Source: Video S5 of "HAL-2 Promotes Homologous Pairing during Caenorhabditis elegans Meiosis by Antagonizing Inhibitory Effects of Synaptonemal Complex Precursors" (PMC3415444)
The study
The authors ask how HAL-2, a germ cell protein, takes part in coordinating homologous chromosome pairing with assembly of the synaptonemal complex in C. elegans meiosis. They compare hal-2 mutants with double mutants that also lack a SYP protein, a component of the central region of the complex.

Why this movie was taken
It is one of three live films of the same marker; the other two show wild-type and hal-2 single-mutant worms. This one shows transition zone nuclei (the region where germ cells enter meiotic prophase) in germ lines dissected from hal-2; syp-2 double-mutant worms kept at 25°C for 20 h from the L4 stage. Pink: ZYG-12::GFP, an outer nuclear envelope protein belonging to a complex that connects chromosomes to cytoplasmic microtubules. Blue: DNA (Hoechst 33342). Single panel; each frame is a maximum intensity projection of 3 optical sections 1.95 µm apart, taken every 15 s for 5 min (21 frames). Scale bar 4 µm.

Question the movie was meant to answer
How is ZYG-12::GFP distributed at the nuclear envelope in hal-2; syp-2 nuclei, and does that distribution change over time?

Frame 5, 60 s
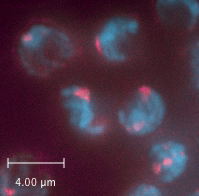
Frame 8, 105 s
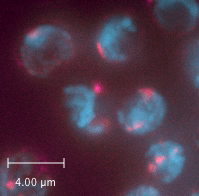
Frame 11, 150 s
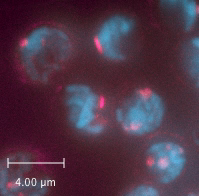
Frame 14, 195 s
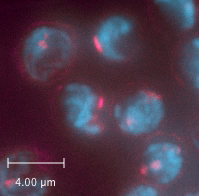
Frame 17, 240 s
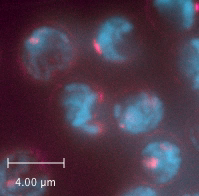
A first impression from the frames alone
The chromatin outline changes with patch position, so a link, a rolling nucleus or two patches at different depths must be separated. Seen: when the patch is outside the chromatin (30, 45, 105, 150 s and later), the chromatin looks broader and sharper with a shoulder toward the patch. When the patch lies over the chromatin (0, 60-90, 120-135 s), the chromatin looks narrower and smoother. Inference: a patch pulling chromosome ends would produce this, and so would a nucleus that rolls back and forth. A third reading is two separate patches, one above the chromatin and one at the equator, shown in turn by focus changes. This weakens the summary's statement that chromatin mostly held its shape during the swings, and it bears on the largest displacements in the film.

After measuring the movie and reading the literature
Moving envelope patch, nearby chromatin shifts with it
In one double-mutant worm germ nucleus, the edge of the DNA nearest a moving nuclear-envelope patch shifts toward the patch while the lower DNA does not follow it step by step, most simply because the patch is attached to that DNA, as already described in normal worms.

In early meiosis, worm chromosomes are attached by their pairing centres to patches of ZYG-12 and SUN-1 in the nuclear envelope, and cytoplasmic motors move the patches. The paper uses this film to say that patches return, and move, when SYP-2 is removed from hal-2 mutants. The first reader asked whether the chromatin of one bent nucleus changes shape as its patch swings, and whether that means pulling, rolling, or two patches at different depths.

The decisive test, dense raw z-stacks, cannot be run: the film is a projection of three sections. Cause was not tested either.

In this one nucleus the shape change is real. With frames registered on the lower chromatin, the right edge of the upper chromatin follows the patch (rho 0.89; step changes 0.82; best at zero lag). The lower edge does not follow it step by step (-0.13). The outline is wider when the patch is at the rim (31.6 vs 29.0 px), but not sharper. An arm points at the patch at 30-45 and 255-270 s. Colour bleed is too small to explain this.

A rigid roll fits badly: the lower chromatin keeps its pattern, a second patch stays put, and after the best in-plane rigid fit the mismatch grows mainly in the upper chromatin (rho 0.71 vs 0.35 below). Two patches shown in turn by focus remain possible. Intermediate positions speak against it, and the crescent neighbour shows no matching change. But the two-patch neighbour's width changes weakly in step (rho 0.51, p = 0.02), and among the seven over-chromatin frames the edge is not significantly graded. The upper-left lobe, which first looked supportive, is not linked step by step. I therefore put local attachment and pulling at about 70%.

A rim test of patch against chromatin is clear in 2 of 4 nuclei of this film, marginal in one and absent in one. In wild type it is clear in 2 of 4 and borderline in 2; there a thin chromatin finger visibly reaches a patch and retracts. In hal-2 single mutants, without patches, it is positive in 0 of 4.

The source figures viewed (1, 2, 4, 8, S3, S6, S7) do not show this coupling in time. A 2010 study already reported chromatin pulled outward by a SUN-1 patch in wild-type worms (PMC2991264). What is left as new is one measured example in hal-2; syp-2: a hint, not proof, that restored patches move chromatin as well as themselves.

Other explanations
1. Focus or two upper patches shown in turn, about 18%. For: signals at the two sites are nearly exclusive (rho -0.76; frame 4: 7 vs 128; frame 6: 141 vs 10); the two-patch neighbour's width changes in step (rho 0.51, p = 0.02); within the over-chromatin frames the edge is not significantly graded. Against: patch x takes intermediate values (76, 94, 104, 100, 82, 77, 86, 96, 89, 82, 101), the edge is graded within the other 14 frames, sharpness does not change, and crescent width shows no match. Single moving patch identity is not proven at 15 s. 
2. Whole-nucleus rigid roll, about 8%. Moving the patch from the rim to over the chromatin would need roughly 60-90 degrees (geometric inference, radius about 24 px), yet the lower body and lower arm keep template correlation 0.97-1.00 and a second patch stays near (125, 102). A small roll added to local movement is not excluded, and the fitted rotation does rise slightly with patch moves. 
3. Bleed, display or compression, about 4%: too small, and the effect survives leaving out patch rows and bright-background frames.

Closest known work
PMC2991264 (opened; 2010): SUN-1::GFP plus Hoechst, 'the chromatin was pulled outward by the SUN-1::GFP patch' at 140 s (Fig 1A, Video S1). Same: chromatin protrudes toward a patch on the partner protein. It also tracked SUN-1 patches in syp-2(ok307), with reduced movement, without Hoechst. Left as new: the same behaviour in one hal-2; syp-2 nucleus, with a number on it. 
PMC3415444 (source, opened): patch movement only. 
PMC9908027, PMC3649994 (opened by keyword): no chromatin deformation found in the passages. PMC8656277 (abstract only): yeast telomere motion with correlated envelope deformation. PMC3255982 not available.

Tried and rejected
Sharpness and whole-outline area: no difference. Upper-left lobe as a second marker of pulling: whole-series rho 0.62 but stepwise 0.23, p = 0.32, so dropped as support. Rim test in the main movie: bent 0.38 (null max 0.18) and ring 0.21 (0.10) positive, two-patch marginal (0.08 vs 0.07), crescent absent (-0.09 vs 0.15); it uses fixed nuclear centres. On/off comparisons in other nuclei: ring area and solidity and two-patch contrast differ (p = 0.03, 0.004, 0.007), probably because 'on' frames are all early and these drift: within frames 1-11 the ring area is 1549 vs 1583. Lower arm versus lower patch not pursued (drift). Two scripts failed and were rewritten.

